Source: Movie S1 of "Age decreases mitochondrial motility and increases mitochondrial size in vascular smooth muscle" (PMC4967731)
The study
The authors image mitochondria in live vascular smooth muscle cells from the cerebral resistance arteries of young adult (3 months) and aged (18 months) male Sprague-Dawley rats, and compare the shape, size and movement of the organelles.

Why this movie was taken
It sets three preparations side by side. Left: freshly isolated cell from a 3-month-old rat. Middle: freshly isolated cell from an 18-month-old rat; the caption mentions a mitochondria-free nuclear region here. Right: vascular smooth muscle cells kept in proliferative culture, as a further comparison. Mitochondria are loaded with TMRE (62.5 nM; shown in grey), a dye that accumulates according to mitochondrial membrane potential, so brightness can drop when a mitochondrion depolarises. Widefield epifluorescence at 37°C, acquired at 10 Hz; related motion tracks cover 5 min, but the movie's own duration and frame interval are not stated. Each panel is 20 µm high. No clock or labels are visible in the frames supplied.

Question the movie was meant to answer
Do mitochondria move within the cell in each of the three preparations, and if so, how much and in what manner?

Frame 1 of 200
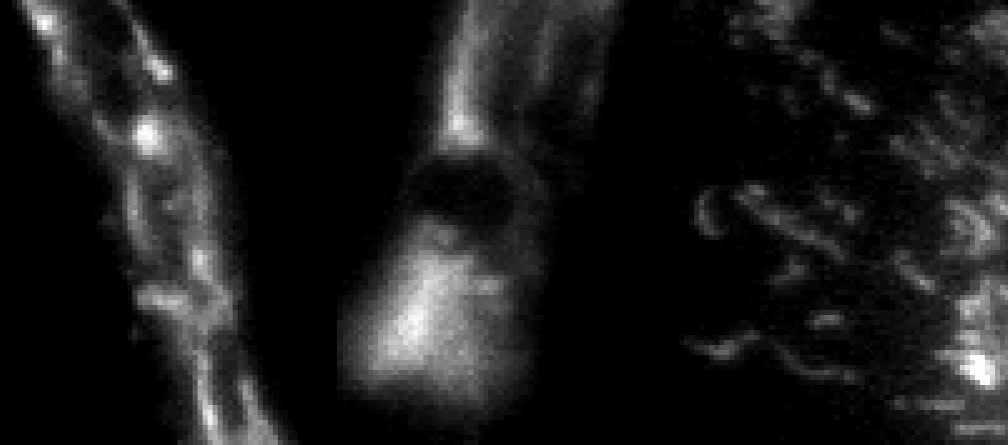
Vascular smooth muscle cells set the diameter of cerebral resistance arteries, and their mitochondria supply ATP, take up calcium released from the nearby sarcoplasmic reticulum and make signalling oxidants. All three preparations have energised mitochondria at the outset, since TMRE is held inside only while the inner membrane keeps its negative potential.

In the young native cell, mitochondria lie as short rods and bright spots in rows along the cell's long axis, probably packed between the contractile filaments and the membrane systems. The aged cell holds dense mitochondrial masses on either side of an oval zone without mitochondria, the nucleus; they merge into a haze partly because widefield imaging collects out-of-focus light from a thick cell. The cultured cells have spread thin, so single mitochondria stand out as curved or straight threads with open cytoplasm between them, crowding into a brighter cluster, probably nearer the cell centre.

In many cultured cells, kinesin and dynein haul mitochondria along microtubules, while tethers and crowding can hold them in place. The movie asks which regime applies to each preparation. One frame cannot show motion, but the cultured threads have the most free space around them, and lasting displacement there would have to be told apart from thermal jiggling and from dimming by depolarisation.

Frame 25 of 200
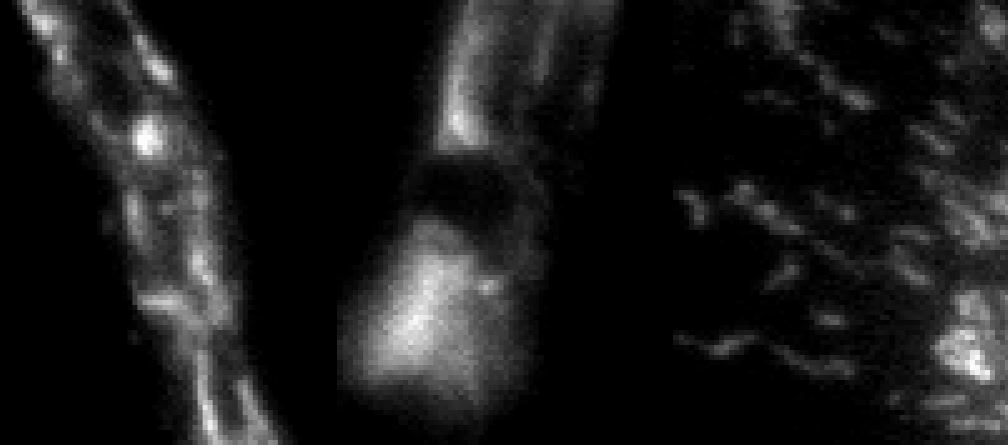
Mitochondria in the cultured cells are moving and changing shape, while those in both native cells stay where they were. The curved mitochondrion at the edge of the cultured network first straightens, then becomes hooked with one end reaching away from the cluster, and the wavy thread below it also extends its outer tip. A nearby rod draws out a thin tail toward the cluster, which comes close to its neighbour; fusion cannot be judged at this resolution. A motor pulling one end along a microtubule while the rest stays anchored would probably explain such stretching, though microtubule sliding is possible. Other short rods barely shift, so the whole cell is not drifting. The crowded cluster also rearranges, but its overlapping members cannot be followed individually.

In the young cell the rows and bright spots hold their places, and in the aged cell the masses still border the nucleus. Their mitochondria remain energised, so lost membrane potential does not explain the stillness; confinement or tethering probably does.

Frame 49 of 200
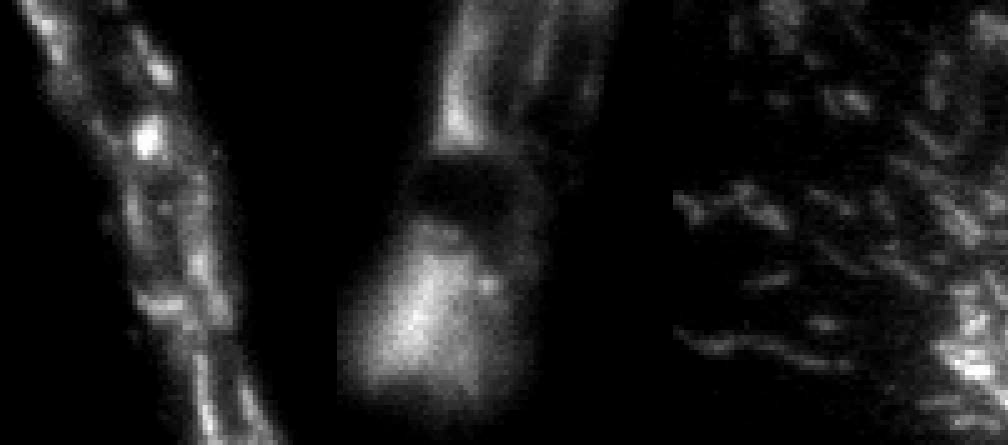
Cultured-cell mitochondria keep moving by local bending, turning and short shifts, and two of them now meet end to end. The wavy outer thread smooths out, and by frames 45-47 its inner end closes the clear gap to the next curved thread, so the pair runs as one line about 7 µm long. They may only touch or overlap; this contrast cannot show shared contents. A small bead at the second thread's inner end separates from it at about the same time. A short oblique rod nearby swings until it lies flatter, while the rod beside it stays in place. That contrast again argues against whole-cell drift, and probably means motor engagement and tethering differ from one mitochondrion to the next. From about frame 33 another rod stands apart in the space beside the crowded cluster, perhaps having moved out of it, though it could have risen into focus.

The thin tail I described as drawn out from a rod is separated from it by a dim gap by frame 29 and still at frame 49; it may be a detached piece, or a neighbour that only overlapped it, so stretching is less certain.

In the young cell the rows and bright spots hold their positions, although one short rod lying across them is subtly remodelled. The aged masses keep their places beside the nucleus. Both remain energised, which extends the evidence that native mitochondria are restrained at either age.

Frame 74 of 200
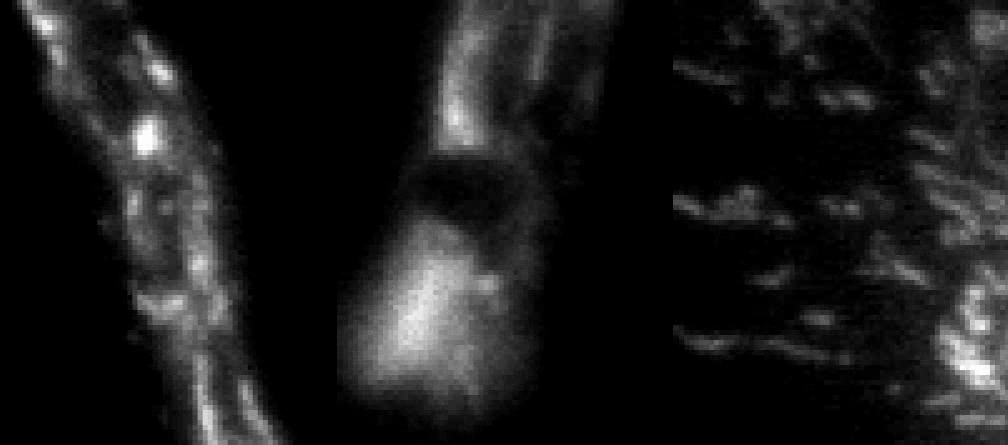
Cultured-cell mitochondria now also make fast, directed runs, so local bending is not their only movement. A thread enters from beyond the imaged area at frames 60-62, pauses with about 1.5 µm showing, then advances at frame 66 until about 3 µm is in view and its tip meets a small rod already lying ahead. The tip advances in steps from the edge toward the crowded side of the network, which fits haulage along a microtubule better than a rise into focus. Between frames 49 and 53 the faint piece that had parted from its rod shifts about a micrometre inward, to lie against an oblique rod. It leaves its former partner behind, so it now behaves as a separate mitochondrion, whether it divided off or had only overlapped. These quick shifts followed by pauses fit motors that engage and release better than random jiggling.

The long outer thread shows a dim gap at about frames 66-72, where its two members had met, so two neighbours parting slightly is likelier than fission. The rod beside the hooked mitochondrion also shows a separate spot at its inner end by frames 70-74, a possible division or an uncovered neighbour. Short rods nearby scarcely move.

No native mitochondrion travels. In the aged cell the larger mass has begun to creep a few tenths of a micrometre over the nuclear zone, far slower than the runs in culture.

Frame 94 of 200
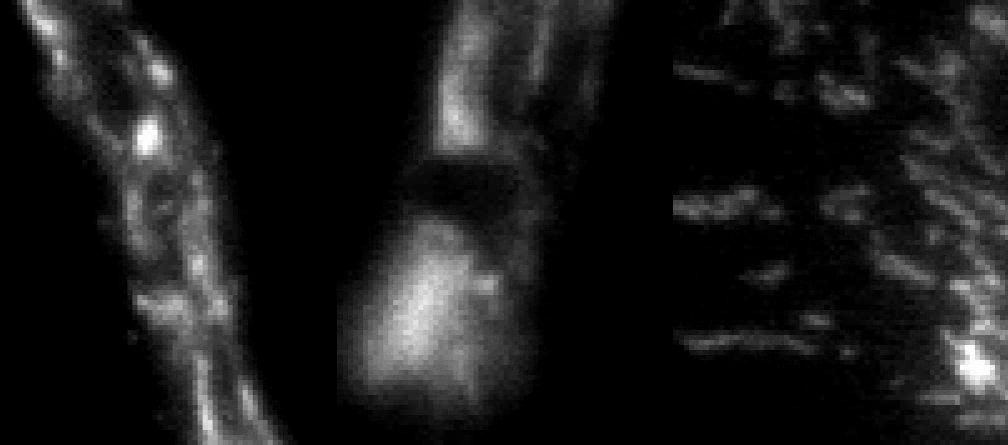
Cultured-cell mitochondria now mainly reshape and regroup over short distances. The rod that had stood apart beside the crowded cluster moves about a micrometre outward and, by frames 84-94, lies against a short mitochondrion, so the pair outlines a loop. The dim gap in the long outer thread closes by about frame 81, and by frame 94 its two members lie partly side by side, which fits overlapping neighbours better than fission and repair. The inner end draws back slightly from the small bead, which barely moves. The thread that ran in earlier swings alongside the small rod at its tip around frames 78-84, then pulls back by somewhat under a micrometre, so it is not anchored there.

The faint piece beside the oblique rod makes a fork with it until frame 87, then the two abruptly line up as one curved body by frame 91. Probably a motor swung one onto the other's microtubule track; fusion cannot be told from close apposition. The crowded cluster gathers into a compact bright mass as its upper loop opens into a column, so brightening there may reflect overlap rather than a higher membrane potential.

Native mitochondria stay energised and none is transported, still consistent with restraint. The aged masses continue to close slowly on the nuclear zone.

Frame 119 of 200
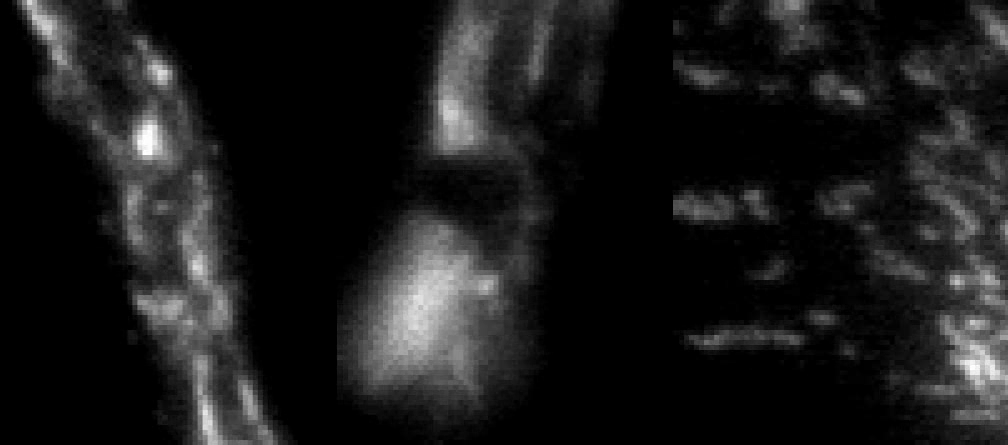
A second directed run in the cultured cells follows the path of the first. A compact bright mitochondrion appears at the edge of the imaged area around frames 109-111, slides inward along the earlier thread, covers roughly 1.4 µm between frames 114 and 117, and stops near the thread's tip. TMRE signal in that region about doubles as it arrives, so material probably came in, rather than the thread simply bunching up. Repeated use of one path fits a shared microtubule track.

The compact cluster partly comes apart. The column joining it to a neighbouring spot breaks by about frame 102, and by frames 115-119 the solid mass has loosened into separate bright strands. Its peak brightness falls while its total signal hardly changes, which supports overlap, rather than high membrane potential, as the source of the earlier brightness, though a slight focus change could also sharpen the strands.

In the peripheral row formed by the hooked mitochondrion and its neighbouring rod, a gap opens before the inner tip by frames 117-119; this may be fission or two parting neighbours. The long thread's inner end has drawn back about half a micrometre, while the bead beyond it and the nearby short rod hold position, so retraction is local.

Native mitochondria are still not transported, but the aged cell's mitochondria-free zone is now roughly half a micrometre narrower than at the start.

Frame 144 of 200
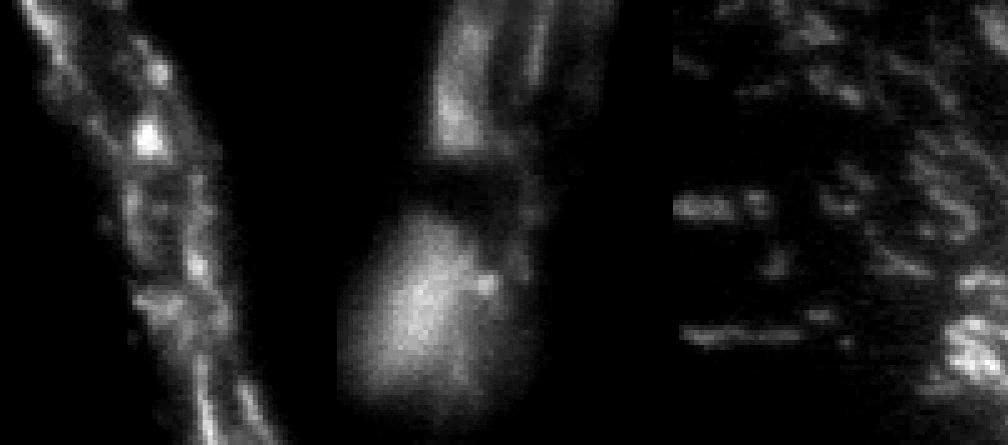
The bright mitochondrion that ran in along the earlier thread now backs out again. From about frame 125 its inner end retreats toward the periphery by just over a micrometre, and by frame 144 TMRE signal there has fallen by about two-thirds, mostly because it has left the imaged area, though some dimming cannot be excluded. Reversal fits two-way motor traffic, as described in other cultured vascular myocytes [PMC3884171].

Other mitochondria reshape independently. The looped pair beside the network opens by about frame 127, and by frame 131 it is a short curved body and a separate rod. These correspond to the two that came together to make the loop, so lost contact is likelier than fission. The gap before the inner tip of the peripheral row persists and the tip rounds up, but fission and parting neighbours remain equally possible.

Elsewhere a short, blurred rod and a thin segment beyond it line up as one oblique thread nearly 4 µm long by frames 140-144. A similar curved body was visible at frames 110-114, so overlap or refocusing explains this better than stretching. A small rod in the open cytoplasm turns upright. The loosened cluster packs together again by frames 123-127, so its members gather and spread reversibly.

Short bodies beside the long thread barely move. Native mitochondria remain energised and untransported, while the aged mitochondria-free zone keeps narrowing.

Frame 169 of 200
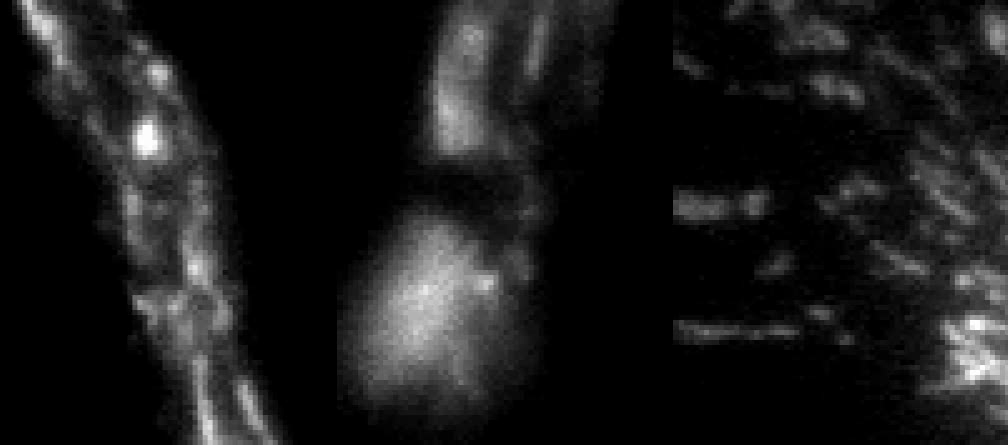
Cultured-cell mitochondria are still making and breaking contacts. The short curved body and the rod that separated earlier come back together. The rod fades and shortens around frames 152-157, and by frame 161 the pair forms one bent body that persists to frame 169. Their parting therefore looks less like lasting fission and more like two mitochondria uncrossing and touching again, although true refusion remains possible.

A hooked thread deeper in the network loses its hook by frame 152 and stays straight, leaving small spots where the bend had been. Probably a pull or a released tether straightened it. The bright cluster loosens again from about frame 157, and the small rod in open cytoplasm swings back from upright to oblique. Short bodies near the long thread hold position.

In the young cell, remodelling of the rod that lies across the rows has accumulated gradually: it now reads as small spots beside a loop. An elongated mitochondrion at the cell's margin has also become rounder, perhaps by tilting. The surrounding rows and spots stay put. In the aged cell the masses have closed the mitochondria-free zone by well over half a micrometre and a spot beside the nucleus has brightened, yet the cell's total signal is within about 1% of its starting value. That points to slow change in cell shape or focus rather than loss of potential; neither native cell shows transport.

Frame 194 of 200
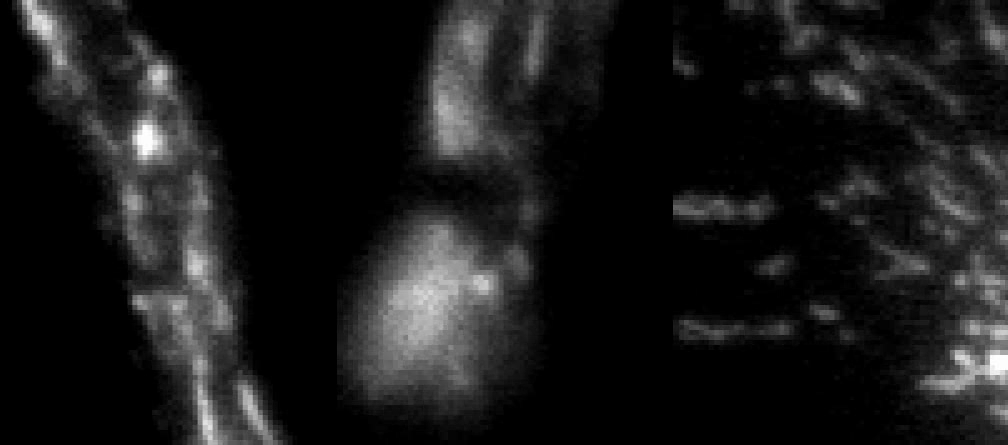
Mitochondria in the cultured cells are still trading contacts. The gap before the inner tip of the peripheral row narrows from about frame 177 and is bridged by frames 186-194, leaving a beaded but continuous row. Two neighbours touching again would explain this most simply; refusion after a division cannot be told from it.

Deeper in, the oblique rod's faint second arm stands out from about frames 177-181, and by frame 194 the two form a clear fork opening toward the periphery, as they did earlier. Probably an overlapping neighbour swings away from the rod, so their earlier alignment was reversible contact. The bright cluster bunches around frame 181, then thins on its peripheral side by frame 194, as though members were drawn toward the cell interior, though refocusing may add to this. The short rods by the long thread hardly move.

In the young cell, the crowded patch changes from a loop to more parallel strands while its neighbours hold position, so native mitochondria can probably wobble or reshape locally without travelling. The aged masses stay on either side of the nucleus but keep edging toward each other across it, by slow deformation rather than transport of single mitochondria.

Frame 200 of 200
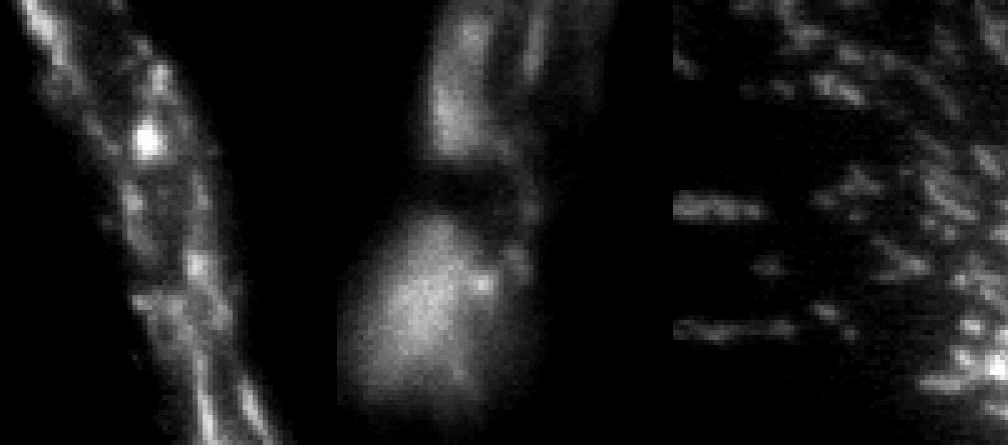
Cultured-cell mitochondria are still reshaping at the end, over submicron distances. The peripheral row keeps its bridged tip, which flattens into line with the rest, so end-to-end contact lasts but fusion remains unproven. The bright cluster resolves into more separate round spots by frames 197-200, probably as members part or turn. The small rod in open cytoplasm has dimmed while the short rod near it stays bright and in place; a tilt out of focus or partial depolarisation could explain this, but not transport. The fork persists.

The young cell's arrangement does not visibly change over these last frames, and the aged masses still flank a narrowed mitochondria-free zone.

Across the movie, cultured mitochondria bend, regroup and occasionally make directed runs, in at least one case reversing, probably driven by motors. Native mitochondria at both ages stay energised and show no transport: the young cell has only local reshaping, and the aged cell a slow shape change in which the zone between its masses narrows by roughly a micrometre. Tethers or packed contractile filaments probably restrain them. Dense haze could hide small movements in the aged cell.

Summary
In arterial muscle, mitochondria supply ATP and buffer calcium where they sit, so their freedom to move sets how far that supply can be redistributed. TMRE retention shows energised mitochondria in all three preparations throughout. Frame times are not stated, so I give frame numbers.

Cultured mitochondria bent, turned and regrouped from the first frames onward. One thread advanced stepwise into view at frames 60-66. A brighter mitochondrion followed the same path at frames 109-117, covering about 1.4 µm in three frames, and backed out by frame 144; stepwise entry and reversal favour motor transport over refocusing. Two outer threads met end to end at frames 45-47, then lay partly side by side. The bright cluster compacted by frame 94, loosened by 119, repacked by 123-127 and spread again by 200. Several apparent breaks later closed, so fission and fusion remain unproven.

Young-cell mitochondria kept their rows and spots, while one crowded patch and a marginal rod gradually changed shape. The aged masses stayed on either side of the nucleus, but the zone between them slowly narrowed by roughly a micrometre. Tethering or packed contractile filaments probably restrain native mitochondria; the movie does not test this.

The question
Cultured mitochondria move: mostly submicron bending, swinging and regrouping, with occasional directed displacements of a micrometre or more (frames 49-53, 60-66 and 109-144). Individuals differ: one short rod ends within about 0.3 µm of its start, while a bead and thread beside it sweep sideways by about 2 and 1.5 µm. Mitochondria in the young native cell show no sustained transport, only local reshaping. Aged-cell mitochondria also show no clear transport, but their masses slowly change outline and haze hides individuals. After 200 frames the fine TMRE pattern still correlates with its start at about 0.8 in the young cell and 0.6 in the aged cell, against about 0.1 in culture. This agrees with earlier work in which most native vascular mitochondria show only restricted Brownian displacement and cultured ones move in brief bursts [PMC3884171].

The movie answers clearly for the contrast between culture and the young cell, and partly for the aged cell. It cannot give speeds without a frame interval, establish an age effect from one cell per age, or identify the mechanism.

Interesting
1. Mobile and nearly stationary mitochondria lie side by side in culture, and two runs used one path. Tethering or motor engagement may be set organelle by organelle, with some tracks favoured. I am confident of the difference, unsure of its cause. Test: image microtubules and endoplasmic reticulum with TMRE, then depolymerise microtubules or inhibit motors.

2. Cultured mitochondria repeatedly part and rejoin, as at the inner tip of the peripheral row (gap at frame 119, bridged by 186-194) and in the looped pair (formed by 84-94, apart by 131, together by 161). That pair's members were separate before they met, so contact or overlap is likelier there than fission; confidence in fusion anywhere is low. Test: track matrix photoactivatable GFP for content mixing at higher resolution.

3. The aged cell's mitochondria-free zone narrows steadily, mainly because the larger mass creeps over it. That mass loses about 7% of its signal while the one across the nucleus gains about 11%, and the cell's total changes by under 2%. General bleaching, dye loss or depolarisation therefore fits poorly; slow contraction, nuclear shift or focus drift fits better. Confidence in change is high, in cause low. Test: confocal stacks with nuclear and membrane markers and a potential-insensitive mitochondrial label.

